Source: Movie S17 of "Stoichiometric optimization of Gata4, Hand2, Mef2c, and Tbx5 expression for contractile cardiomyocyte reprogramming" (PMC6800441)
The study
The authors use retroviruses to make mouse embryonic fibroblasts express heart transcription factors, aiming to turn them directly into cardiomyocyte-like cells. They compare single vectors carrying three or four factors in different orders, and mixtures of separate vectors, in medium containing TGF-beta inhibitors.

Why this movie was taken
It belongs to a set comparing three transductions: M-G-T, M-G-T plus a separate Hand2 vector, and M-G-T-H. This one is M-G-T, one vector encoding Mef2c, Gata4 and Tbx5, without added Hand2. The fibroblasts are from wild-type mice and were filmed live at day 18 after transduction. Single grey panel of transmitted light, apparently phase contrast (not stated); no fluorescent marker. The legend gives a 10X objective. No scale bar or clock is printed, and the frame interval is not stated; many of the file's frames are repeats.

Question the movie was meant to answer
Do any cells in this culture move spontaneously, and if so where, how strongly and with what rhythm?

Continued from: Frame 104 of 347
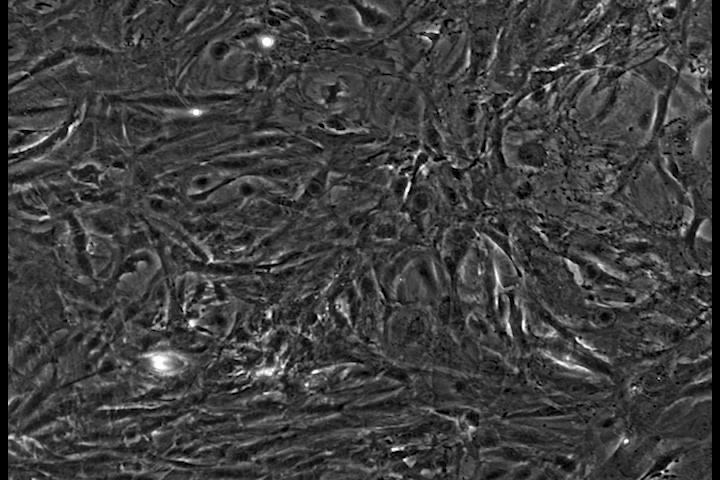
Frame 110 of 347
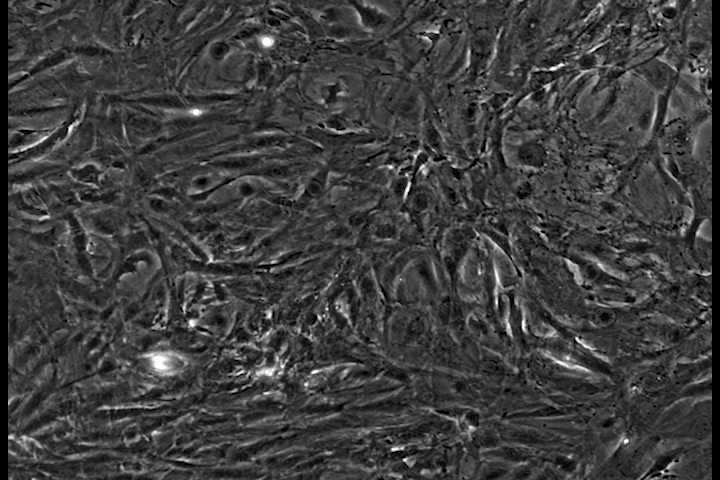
The slender processes beside the dark spindle cell peak near frame 106 and are well on the way back by frame 110, completing their third pull. The spindle's own end moves only slightly, so this looks again like a neighbour tugging on it rather than a third contraction of the spindle. The lower part of the granular patch starts to shift as the processes relax, and the streaked cell above the spindle twitches.

The upper patch meanwhile comes back from the far end of its swing toward the bundles. The lower patch followed the processes with a delay this time, whereas near frame 35 they moved almost together. A variable delay is hard to explain by rigid attachment alone and suggests weak or intermittent electrical coupling, though that is a guess. The thick refractile cell and the flat nucleated cell stay at rest.

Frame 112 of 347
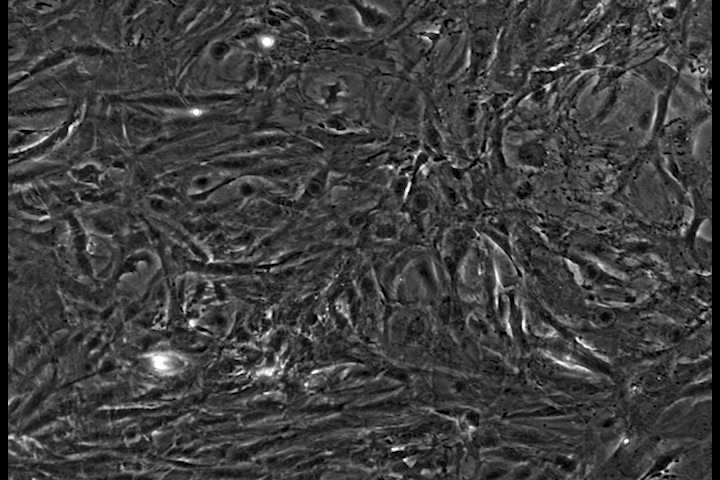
The granular patch is still moving across these two frames. Its lower part shifts farther along the bundles and the upper part goes a little farther toward them, while the slender processes beside the dark spindle cell have relaxed and the streaked cell above it is easing. A broad, flat cell well beyond the slanting cell begins another small twitch.

Such a mixture of pulling, relaxing and resting cells at one moment shows how little the active cells share a common beat. The dark spindle cell, the thick refractile cell and the flat nucleated cell are quiet. The interval covers only one step between distinct pictures, so it says little about rhythm by itself, but every moving site here has moved before and recovered.

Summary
Retroviral Mef2c, Gata4 and Tbx5 can push fibroblasts toward a heart programme, but a self-beating cell also needs cycling membrane currents, calcium release and reuptake, and sarcomeres that pull against its attachments. At day 18 the culture was a crowded sheet of spindle and broad, flat cells, most of which stayed still. A minority of sites moved from the start, each returning to its place. The upper granular patch swung to and fro throughout, reaching the far end of its swing near frames 11, 26, 44, 65, 86 and 104. The end of the dark spindle cell above it twitched strongly at 20–22 and 67–74. Slender processes beside that end pulled at 35–37, 71–76 and 104–106, with the lower patch moving near the same times. In the lower bundles one spindle pulled at 22, 52 and 91 and another at 37–41 and 80–86. A streaked cell and a distant flat cell gave small twitches, and the thick refractile cell shifted once, at 41–52. No cell migrated. The file then replays: frames 116–230 are identical to 1–115, and the rest repeats them again, so only about 38 distinct pictures exist.

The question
Yes, cells in this culture move spontaneously, in and around the granular patch and at a few separate places nearby. The movements are weak, a small fraction of a cell width, but local and reversible, and they exceed a slight sway shared by the whole field. The dark spindle cell gives the clearest single pulls; the upper patch is the most rhythmic, with about six cycles per replayed stretch. The other repeating sites give two to seven pulls, often unevenly spaced. If the file plays at standard video rate and in real time, neither of which is stated, the upper patch would beat about 1.6 times a second and the dark spindle about 0.5. The fine striping every fifteen frames is a blend of successive pictures and is not a beat rhythm. Some sites may be dragged passively. In the single companion fields with added Hand2, more of the field moved by the same measure, but one field per condition cannot show Hand2's effect; elsewhere, ensuring all four factors markedly improved contractile function over three (PMC6482135).

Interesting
First, neighbouring sites keep different rhythms. The processes beside the dark spindle cell pull when it is quiet, and the upper patch cycles several times between the spindle's beats. I am fairly sure of the asynchrony and unsure of the cause: poor gap-junction coupling, or fibroblasts between active cells. In the early mouse heart, scattered cells also show asynchronous calcium oscillations before overt beating (PMC5059139). Calcium imaging of the same field, then connexin 43 staining and dye transfer, would test coupling.

Second, several sites fire unevenly: the lower-bundle spindle's gaps were 30 and 39 file frames. Fibroblast load could contribute, since adult cardiac fibroblasts made cocultured stem-cell-derived heart cells beat irregularly (PMC4736407). Confidence is moderate for the unevenness and low for the cause. Long, timestamped recordings come first; then ivabradine and ryanodine could test pacemaker current and store release.

Third, in the first two pulls of the lower-bundle spindle, one point shifts first, then two points along the cell draw together. Contraction may start at one end and reach the other later, as patchy sarcomeres would allow. Confidence is low to moderate at this resolution. Higher-magnification imaging with a sarcomere reporter such as Titin-eGFP, alongside calcium, would show whether activation or sarcomere order is uneven.

